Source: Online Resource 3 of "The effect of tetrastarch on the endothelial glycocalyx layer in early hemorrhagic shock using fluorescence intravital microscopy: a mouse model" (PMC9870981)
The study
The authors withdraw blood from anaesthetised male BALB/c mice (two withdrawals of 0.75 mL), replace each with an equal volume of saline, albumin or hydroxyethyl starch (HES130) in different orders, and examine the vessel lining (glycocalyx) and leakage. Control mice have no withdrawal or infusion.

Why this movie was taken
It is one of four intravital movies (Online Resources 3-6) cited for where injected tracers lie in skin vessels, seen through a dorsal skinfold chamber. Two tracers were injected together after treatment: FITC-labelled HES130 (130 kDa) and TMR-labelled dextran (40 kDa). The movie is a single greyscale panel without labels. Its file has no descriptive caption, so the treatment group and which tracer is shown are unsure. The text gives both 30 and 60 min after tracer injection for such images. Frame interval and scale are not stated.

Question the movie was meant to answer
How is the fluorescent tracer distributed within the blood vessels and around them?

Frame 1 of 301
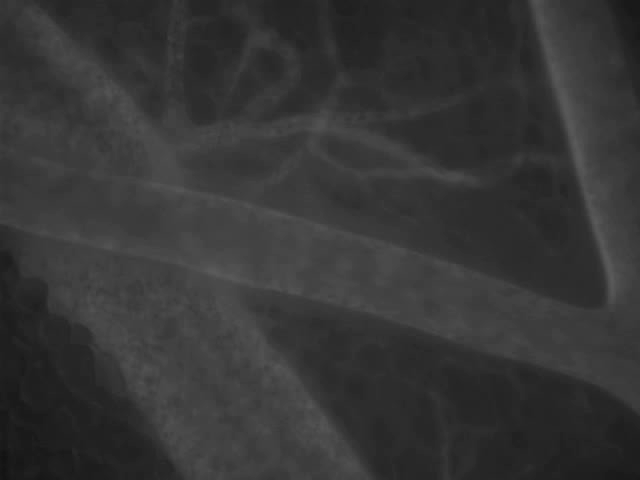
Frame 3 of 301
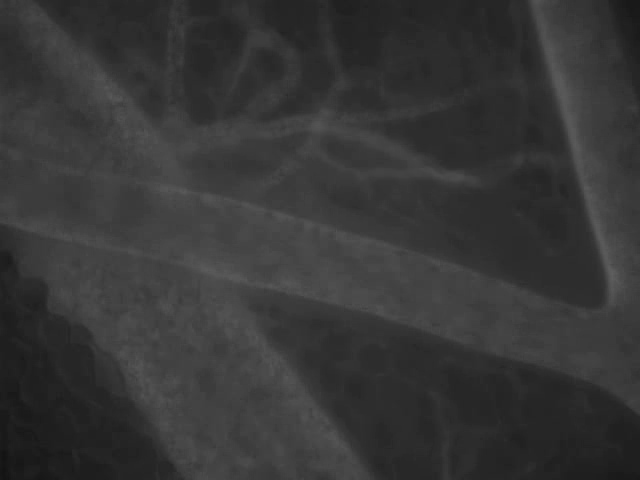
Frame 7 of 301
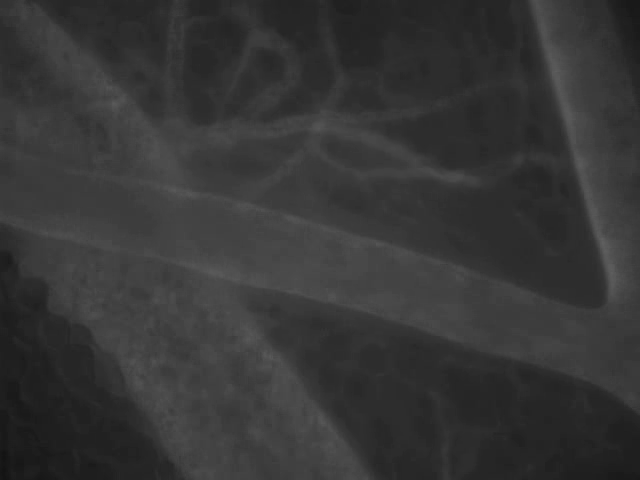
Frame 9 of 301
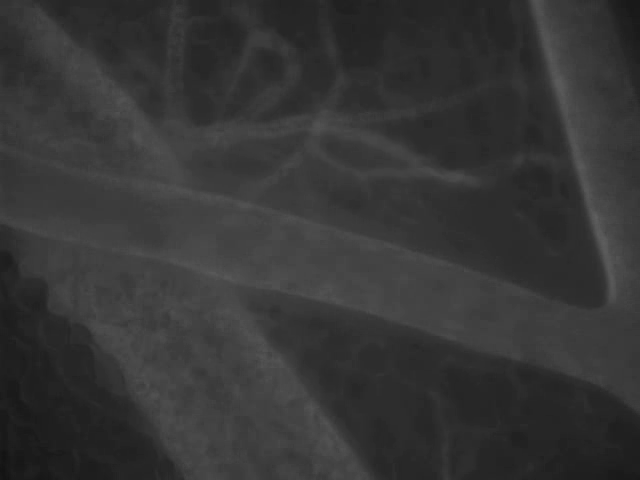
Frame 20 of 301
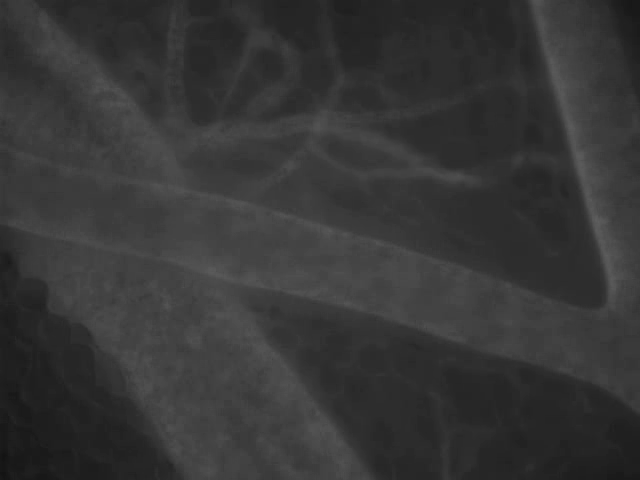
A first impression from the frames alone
A thin, sharp tracer edge lines the arteriole but not the venule. Seen: the crossing vessel keeps a narrow bright line on both walls throughout, continuous across the venule. The venule has only broad, grainy, moving bright margins and no comparable rim. Per the notes, another recording of this field lacks the edges. Inference: some tracer may be held at or near the arteriolar wall (glycocalyx, endothelium or just outside it), so retention may depend on vessel type as well as on the tracer. The arteriole may simply be in better focus than the venule, and a cell-poor plasma sleeve contributes some flicker.

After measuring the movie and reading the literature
Starch lines the artery; vein contrast unproven
In one mouse the injected fluorescent starch makes a steady bright line just inside one small artery's wall (53 of 60 wall stretches), mostly without a matching dextran line; the paper already reports this, and the idea that the neighbouring vein lacks such a line is not established, since one of the vein's two walls shows a patchy, blurrier version.

Three tests this finding needs cannot be run here: a focus series on the venule, washout or enzyme removal, and a second saline-treated animal. What follows concerns one artery and one venule in one mouse.

A labelled starch and a labelled dextran were injected together. The supplement says this movie shows starch in the saline-only group and MOESM5 shows dextran. Both files show the same field to about 0.3 px, so dextran serves as a control for focus and vessel shape.

The artery line is real. Starch forms it in 53 of 60 wall stretches; dextran in 14 of 60. It lies 2.5-4 px inside the dextran edge and mostly survives a low-percentile projection, except on the faintest segment. In an animal given unlabelled starch first, the artery shows it in 1 of 40 stretches. This favours starch held at or near the inner wall.

Several counts go against a pure starch reading. All 14 dextran stretches lie where the artery crosses the venule, and dextran lines the parent vessel's wall in 20 of 20 stretches, although more weakly than starch. Part of the brightness in those places is therefore common to both tracers, as expected from plasma at the vessel edge or from optics. Electron microscopy of this group is only very weakly positive, and its syndecan-1 stain is faint. What holds the starch is untested.

The contrast with the venule is not established. By the same criterion starch forms a line in 16 of 30 stretches of the venule's right wall and 0 of 10 of its left wall; dextran in 0 of 40. The starch-minus-dextran index on the right wall (0.089-0.116) overlaps the artery's (0.090-0.163), though the left wall is lower at 0.044. The venule's excess is broad and straddles the wall. Its edges are less sharp, and blurring the artery to match lowers weaker segments to the venule's level but leaves stronger ones visible. Focus, tissue haze, leaked starch and a true difference remain open.

The wall localisation is the paper's own result for this movie, pictured in Fig. 9, and the same group reported it earlier for a smaller starch. Labelled starch also lines isolated rat aorta. In a similar chamber, lectin stains a layer in arterioles and venules alike. I found no artery-vein comparison for starch.

Conclusion: a known arterial result, with an unproven venous contrast.

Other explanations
1. Cell-poor plasma layer plus light absorption by blood. For: width and place; flicker peaks just inside the line; dextran lines over the venule and on the parent wall. Against: no dextran line in 40 of 40 other artery stretches, and no starch line in 39 of 40 HES-NS artery stretches. About 25% as main cause; likely contributes.

2. Display scaling or compression. Against: no saturation; monotonic scaling does not remove a local maximum (inference). About 3%.

For the venule difference:
3. Focus, geometry and overlying tissue. For: venule dextran edge wider (6.5-9 px vs 4-5.5); blurring the artery by 2.6 px drops its weaker segments to 0.025, 0.016 and -0.019, the venule's range. Against: stronger segments stay at 0.07-0.09, and the parent wall shows a clear line at 6.5-8 px edge width. About 55%.

4. True weaker starch retention by the venule. For: left wall 0 of 10, no crisp line anywhere. Against: right wall 16 of 30. About 15%.

5. Leaked starch or haze beside the venule. For: the excess straddles the wall, starch edge 2.5-3 px outside the dextran edge; tissue starch is raised in NS-NS, significant at 60 and 90 min. Against: no direct test. About 30%. Rivals 3 and 5 can both hold.

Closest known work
Nearest: PMC9870981 (source, opened), which states the wall localisation for this movie. What is left as new: only counts, and an unresolved venule comparison.

PMC6992552 (opened, passages): same group and model; FITC-HES70 on inner artery wall in C, NS and NS-A but not after HES130; dextran uniform. Smaller starch, arteries.

PMC8140106 (opened, passages): FITC-HES130 and HES200 bright on the endothelium of isolated rat aorta. Large artery, ex vivo.

PMC8476805 (opened, passages): lectin-stained glycocalyx in mouse skinfold chamber measured in arterioles (1.79) and venules (1.51). Different probe; venules do stain.

PMC8593246 (opened, passages): lectin index in pial arterioles only. PMC4289188 (opened, passages): heparan sulphate layer in rat arterioles and venules; no starch.

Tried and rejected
Drift, repeated frames, saturation and scaling rejected as causes of the artery line. Purely moving plasma made unlikely by low-percentile projection. A general FITC optical artefact made unlikely by the HES-NS artery. My earlier wording that dextran has no artery line was too strong: it has weak ones over the venule and on the parent wall. My earlier count of "two of three venule edges" is corrected to one of two walls, because the right and upper-right segments are the same wall. Blur matching was mixed. Artery identity is from form; flow direction was not measured.

